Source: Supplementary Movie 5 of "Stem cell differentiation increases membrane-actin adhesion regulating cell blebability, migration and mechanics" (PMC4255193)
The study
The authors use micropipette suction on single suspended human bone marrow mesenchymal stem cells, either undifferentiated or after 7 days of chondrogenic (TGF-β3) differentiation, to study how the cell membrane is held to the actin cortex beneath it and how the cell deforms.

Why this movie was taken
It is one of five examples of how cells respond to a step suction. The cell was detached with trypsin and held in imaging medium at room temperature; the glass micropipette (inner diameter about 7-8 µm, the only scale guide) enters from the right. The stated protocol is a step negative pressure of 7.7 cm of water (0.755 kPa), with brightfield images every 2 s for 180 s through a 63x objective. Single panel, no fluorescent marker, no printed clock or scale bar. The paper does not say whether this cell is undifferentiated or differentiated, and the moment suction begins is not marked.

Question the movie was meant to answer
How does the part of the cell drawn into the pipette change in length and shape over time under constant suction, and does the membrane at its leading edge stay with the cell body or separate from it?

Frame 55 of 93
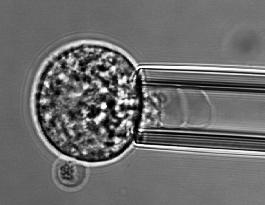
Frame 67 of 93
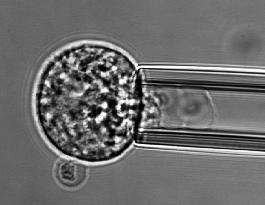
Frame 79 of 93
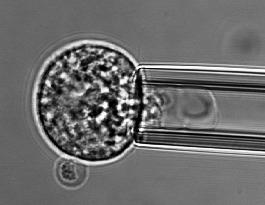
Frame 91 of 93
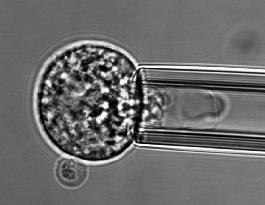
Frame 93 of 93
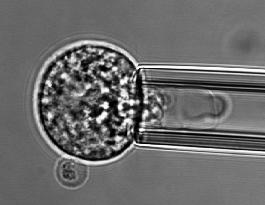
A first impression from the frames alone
The third bleb may run alongside the second instead of starting at its front. The first two separations look serial: bleb two starts at the tip of bleb one. The third behaves differently. A blurred ring appears next to the old partition, behind the leading membrane, while the second front is nearly stalled. Its rear stays at the partition and its forward edge advances steadily. It then meets and passes the second front without a visible pause, as a lobe about half the bore wide. In the last frames its outline looks continuous from inside the second bleb into the new lobe. This suggests a finger of membrane growing from the older junction, out of focus, between the second bleb and the glass. A nested compartment inside the second bleb that later broke through is the main alternative. Either route would mean the weakest membrane-cortex site can lie behind the leading edge, so a single-front length curve would mix two independent fronts.

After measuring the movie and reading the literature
A new bleb starts behind the leading front
In a stem cell sucked into a glass pipette, the third membrane blister first appears about 4 micrometres behind the tip, seemingly on the side of the second blister, and then spreads forward and overtakes the old tip.

Untested first: there is one focal plane and no membrane or actin marker, so the height of the third bleb, which lumen feeds it, and why the membrane fails there cannot be settled.

When suction pulls a blister of membrane (a bleb) off a cell's actin cortex, a new cortex forms and the process can repeat. The paper models repeats at one advancing tip. In Movie 5, bleb two fits that: it starts at the front of bleb one and leaves a partition. Bleb three, one of two later blebs, does not. A dark spot absent at frame 52 is present by frame 60 just beyond the partition, roughly 4 µm behind the leading membrane. It opens into a ring whose rear stays near the partition while the forward edge advances 0.82 px per frame, about 0.07 µm/s; the second front creeps a few pixels. The ring reaches that front near frame 85 and passes it without a visible stall, then moves at 1.13 px per frame. One edge then runs from inside bleb two's outline into the new lobe, with the old front visible beneath it. Pipette drift is under half a pixel.

An outward side bleb lying over or under bleb two explains this best. The edge keeps the same polarity and strength as it leaves bleb two's outline and is far stronger than the partition. Several measurements weaken the case. The lobe edge is not clearly broader than an ordinary bleb edge. A comparable ring in Movie 4 has the opposite contrast, so contrast is not a clean test. The partition's middle fades as the ring appears. A nested compartment or bulging partition therefore stays possible, and growth from the older junction itself is only partly supported.

Movie 4 gives one resolved parallel: a ring grows behind a front that stays at 232-233 px through frame 25, and the front then jumps to 237-240. A second event there is too fast to order, Movie 3 is a visual candidate only, and both movies also contain tip-born blebs. So the claim rests on two events in two cells. It was not seen by eye in the single-bleb and no-bleb movies, but the automatic null was unusable.

The paper says some cells showed three-dimensional blebbing but were treated as unidirectional; its figures and supplements show no origin site or second front. A later paper from the laboratory places successive blebs at the leading edge, and concave flanks favour blebs in Dictyostelium. This is a measured new case of a known kind, with a caution that late length gains may mix two fronts.

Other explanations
1. Nested compartment inside bleb two that breaks through (about 15%). Against: edge equally strong inside and outside, continuous outline, no clear stall. For: no z-information; the movie-4 ring looks nested too.
2. Old partition bulging forward (about 10%). For: its middle fades in f59-64 as the ring appears. Against: it starts as a small spot, and the partition ends and a faint rear band remain.
3. Closed ring at another height plus a separate tip bleb at about f85 (about 8%). For: the old front persists as a line, as after an ordinary tip bleb; edge widths are similar. Against: continuous lower edge, and lobe contrast like the ring's, not like bleb two at birth.
4. Focus or drift (about 2%). Against: mouth drift at most 0.45 px, local growth over 20 or more frames.

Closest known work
Nearest: PMC4255193 (source, passages and figures opened): same cells, acknowledges three-dimensional blebbing; lacks site and front kinetics. PMC4769141 (passages opened): same laboratory and assay, 'multiple successive blebs ... at the leading edge'; differs in placing them at the leading edge. PMC5532237 (passages opened): Dictyostelium blebs prefer concave flanks of pseudopods; differs in organism, no pipette, flank of a pseudopod not of a bleb. PMC5709380 (keyword passages) and PMC9337749 (keyword search, only a reference-list match): nothing relevant in what was read. Left as new: the measured birth point behind the tip and overtaking under constant suction. The search covered open papers only and was short.

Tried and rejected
Focus or drift artefact (rejected). Edge width as proof of height (did not hold: 5-6 versus 3-5 px). Edge polarity as proof of a medium boundary (weakened by the opposite ring in movie 4). Second-front template after about f78-82 (lost lock). Ring area before f52 (second-front motion) and after f78 (clipped). Rear-edge threshold tracker after f70 (jumped to the ring's inner side). Front tracker in movie 3 (failed). Automatic null in movie 2 (contaminated).

